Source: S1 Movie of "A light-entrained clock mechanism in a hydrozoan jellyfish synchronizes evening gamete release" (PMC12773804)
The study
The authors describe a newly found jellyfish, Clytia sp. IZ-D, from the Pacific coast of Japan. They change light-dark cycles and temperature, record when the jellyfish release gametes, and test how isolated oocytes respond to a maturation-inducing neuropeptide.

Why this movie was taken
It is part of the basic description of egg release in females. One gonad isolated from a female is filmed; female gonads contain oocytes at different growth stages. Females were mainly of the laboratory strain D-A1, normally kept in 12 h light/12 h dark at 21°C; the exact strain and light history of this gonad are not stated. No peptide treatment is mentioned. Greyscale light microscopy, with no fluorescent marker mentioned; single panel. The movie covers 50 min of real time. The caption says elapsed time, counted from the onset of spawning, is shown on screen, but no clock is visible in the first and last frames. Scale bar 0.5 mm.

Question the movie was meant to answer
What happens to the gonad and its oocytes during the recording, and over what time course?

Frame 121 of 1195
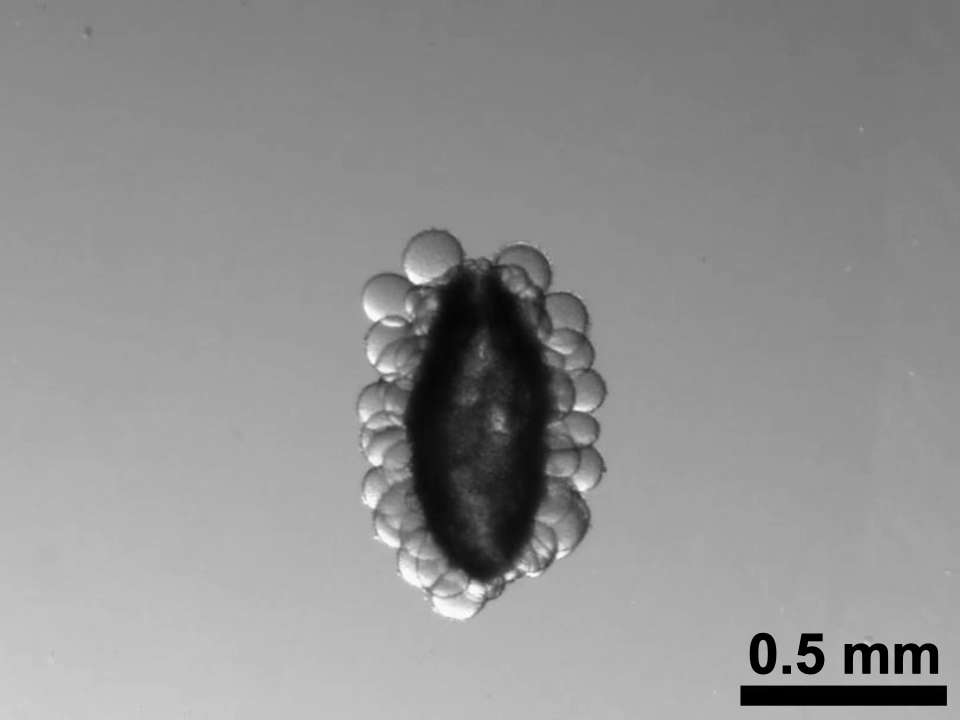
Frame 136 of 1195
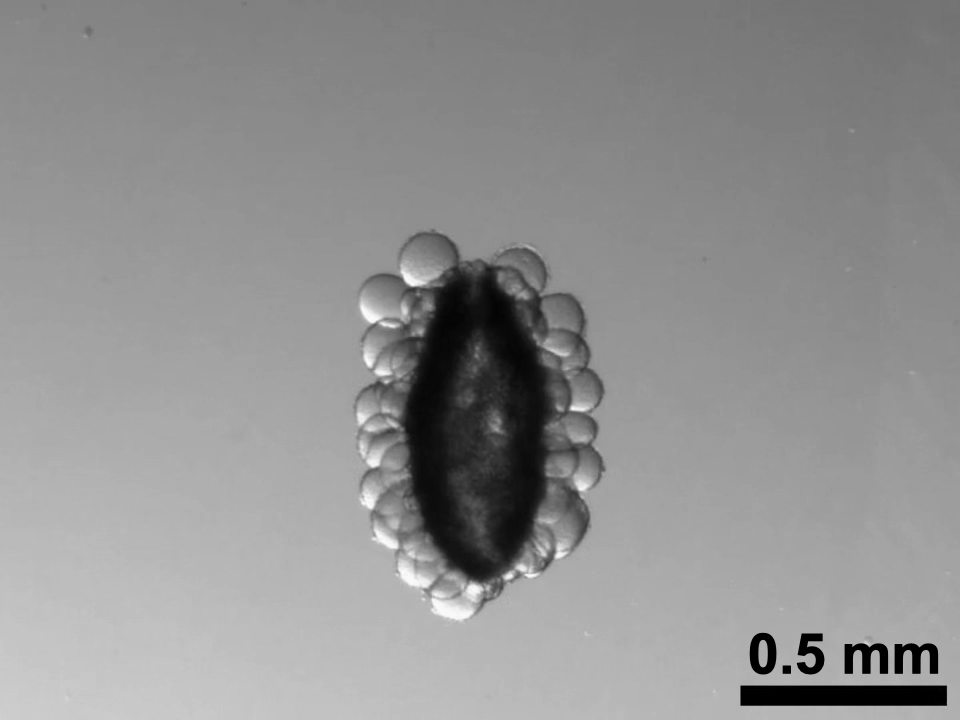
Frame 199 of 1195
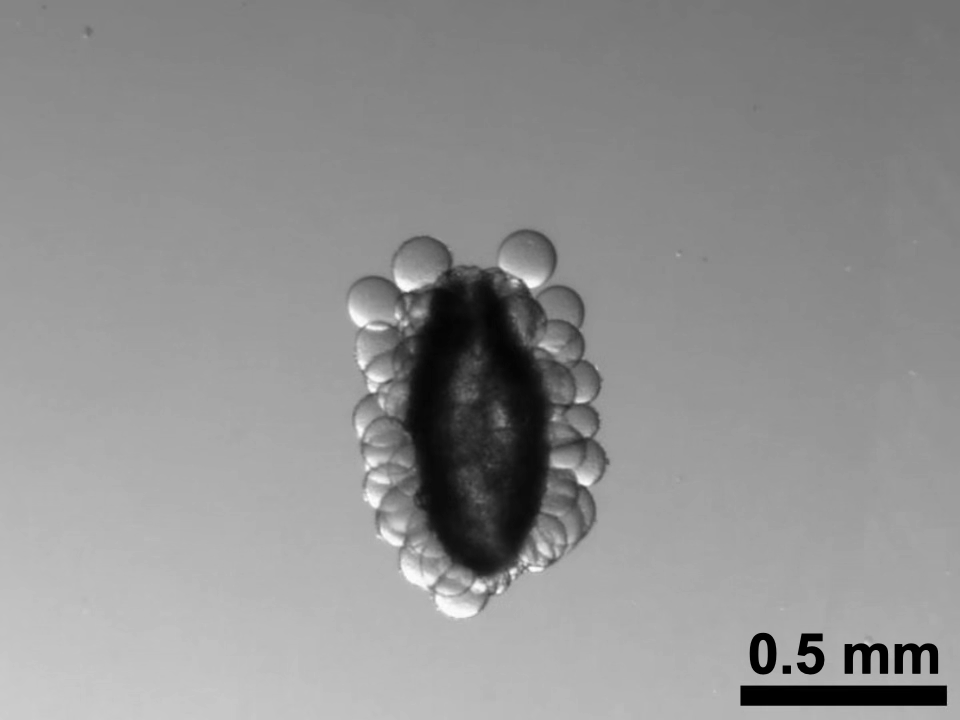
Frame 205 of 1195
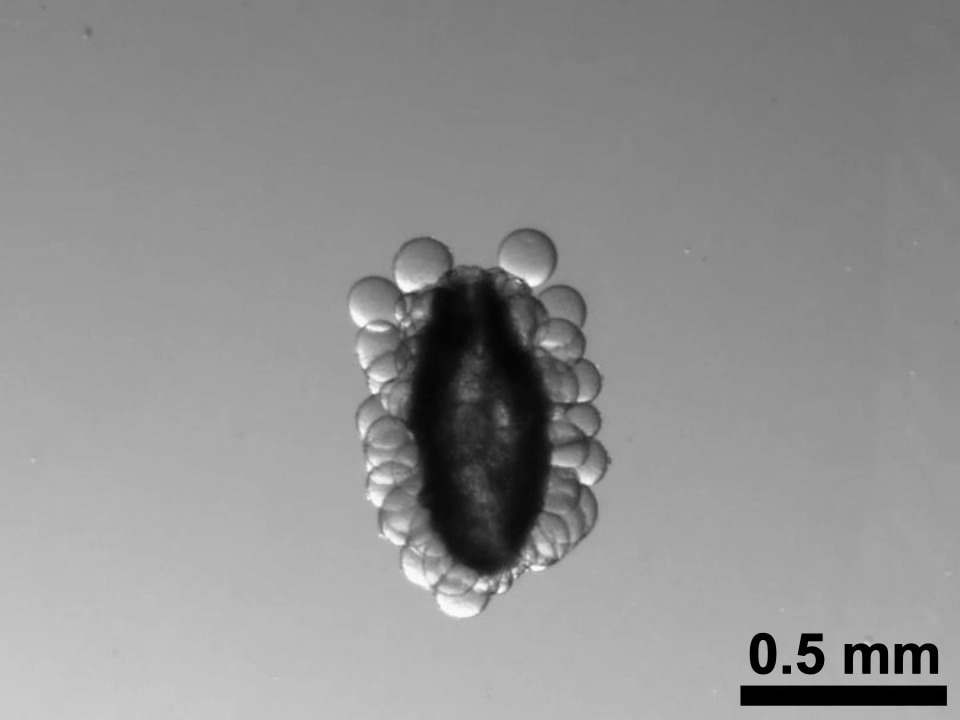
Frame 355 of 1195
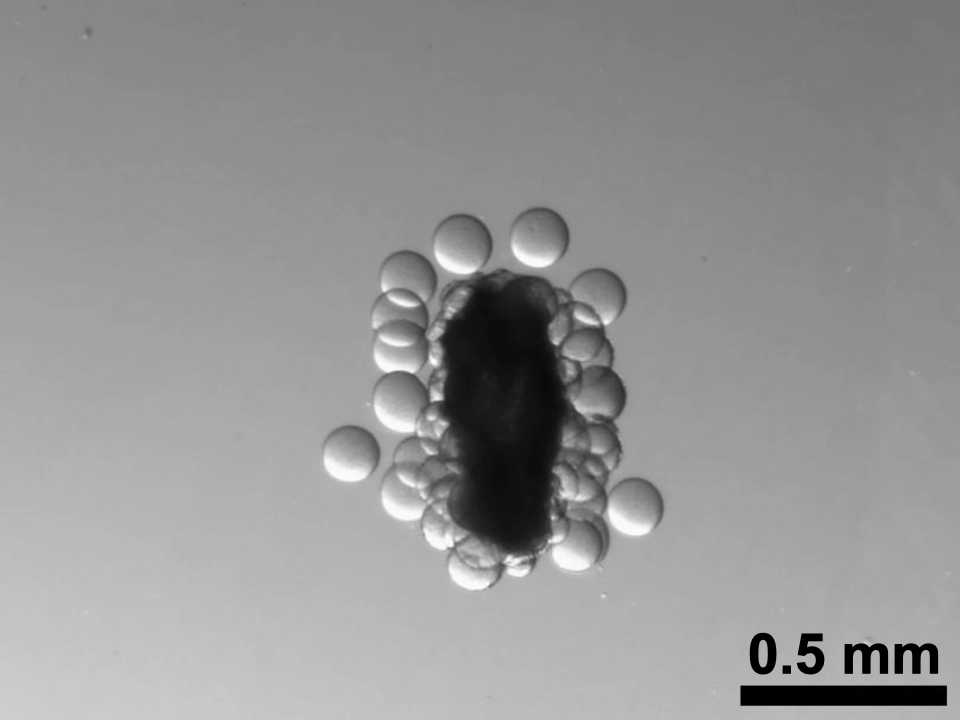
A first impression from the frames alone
The covering layer slides off each ripe oocyte from one side, before the egg leaves. Seen: the oocyte carries a beaded rim at 205 and 239. At 273 it is flattened, most of its edge is smooth, and a small flap remains on one shoulder. At 308 it is a smooth sphere. Earlier, the oocyte across the neck loses its beads while sitting low and then rises. Inference: the stretched ectoderm opens at one point and recoils like a sleeve, rather than dissolving or bursting over the whole surface. The egg would then round up passively. This would place the release decision in a local opening of the ectoderm over each oocyte. The background mentions egg release but gives no mechanism.

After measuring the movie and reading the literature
One egg's cover clears from one side
In a spawning jellyfish ovary, the bumpy cover over one ripe egg cleared from one side to the other and bunched at the egg's base within about a minute, before the egg rose; of six eggs examined closely, only this one clearly did so.

What was not tested comes first. The movie has no label, cut or inhibitor, so the identity of the beaded cover, its tension, and whether it contracts or merely recoils remain inference. The claim that local opening decides release is untested.

Clytia eggs grow between two cell layers and must pass the outer one, the ectoderm. In C. hemisphaerica this layer is known to rupture at spawning and to carry contractile fibres over the oocytes. The source paper does not say how it gives way over an egg.

For the oocyte beside the neck the observation holds. Beads cover its exposed rim until about frame 257. They then vanish in order: the left shoulder at about 263, the top at about 273, the right side at 275 to 281. What remains gathers into a flap and then a collar at the right base. The sweep crosses 80-100 degrees in about 45-50 s. Could the egg simply have rolled? Its interior texture turned only about 8.5 degrees in those frames, so rolling explains about a tenth. Ordered loss plus bunching is what a withdrawing sheet gives, and not what dissolution in place gives. The egg looks flattened at 269 and rounder by 293, then rises; an ellipse fit was too noisy to confirm the flattening.

One part of my earlier reading fails. The beads drift slowly toward the neck before any edge is bare, but the egg interior turns as much, the gonad tilts, and similar drift occurred earlier with the cover intact. That drift is not evidence of creep.

The generalisation also fails. Of six oocytes examined, one clears clearly from one side. One, across the neck, is bared about 80 s before rising, but all visible sectors clear within about 10 s, so no side can be named. One opens at its top with cover drawing back both ways while the bare egg bulges. Three squeeze past a tight waist or leave quickly. These last match, in part, the first reader's own refuting condition of eggs being pushed out, although an opening must form in any case.

Isolated oocytes in S3 and S4 show no beaded rim, so the beads are probably somatic; no other movie shows a female gonad.

I conclude that one egg's cover withdrew from one side, probably ectoderm opening locally. The nearest opened paper, PMC5756024, reports rupture; what is left as new is the side, order and duration for one egg. Drosophila follicles show a similar geometry. Older hydromedusan papers, unavailable here, may already describe it.

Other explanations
1. Egg pushed through a pore while the cover is displaced: describes 3 of 6 eggs (waists); for A 20%, since its cover clears before it rises, though its flattening shows it was under load.
2. Rolling of egg or gonad: explains the slow drift before baring about as well as sliding does; for the final clearing of A 5%, as turning is about a tenth of what is needed. Caveat: interior texture may partly be cover seen face-on.
3. Even dissolution or thinning: A 5% (ordered loss, flap); B 25% (all visible sectors within about 10 s).
4. Retraction along the line of sight: would make B look simultaneous; untestable in one focal plane.
5. Beads are jelly debris and not ectoderm: 10%.
6. Focus or compression artefact: 2%; bare and beaded eggs coexist in the same frames.

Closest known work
Nearest: PMC5756024 (opened), C. hemisphaerica: gametes are released by rupture of the gonad ectoderm, an epitheliomuscular layer with myofibres over the oocytes. Same tissue and event. Left as new: side, order and duration of clearing over one egg. It cites Roosen-Runge 1962, Miller 1979 and Freeman and Ridgway 1988, which I could not open and which may describe it. PMC7290932 (opened): egg released through the gonad ectoderm. PMC7053711 (opened): sperm leave at rupture sites of the gonad epithelium. PMC4335033 (opened): Drosophila follicle loses cells at one end and the rest are squeezed to the other; similar geometry, different tissue, protease-dependent. PMC11567896 (opened): mouse follicle contracts, then ruptures. PMC12779037 (opened): primer, nothing on rupture in the passages returned. Hydra egg emergence with ectodermal collar is a memory only; searches found no paper.

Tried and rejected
Slow creep of the cover before opening: withdrawn after checks, because egg turning and gonad tilt match it. Automatic loss times for A in a check failed (contaminated baseline) and were replaced by sector values. Ellipse aspect was noisy and did not support flattening; local curvature does, though its left-sector values after 269 are spoiled by a neighbour. Correlation shift at frame 267 (r 0.24) not used. B as a second one-sided case: not supported. Eggs were not all counted, since most overlap the gonad.

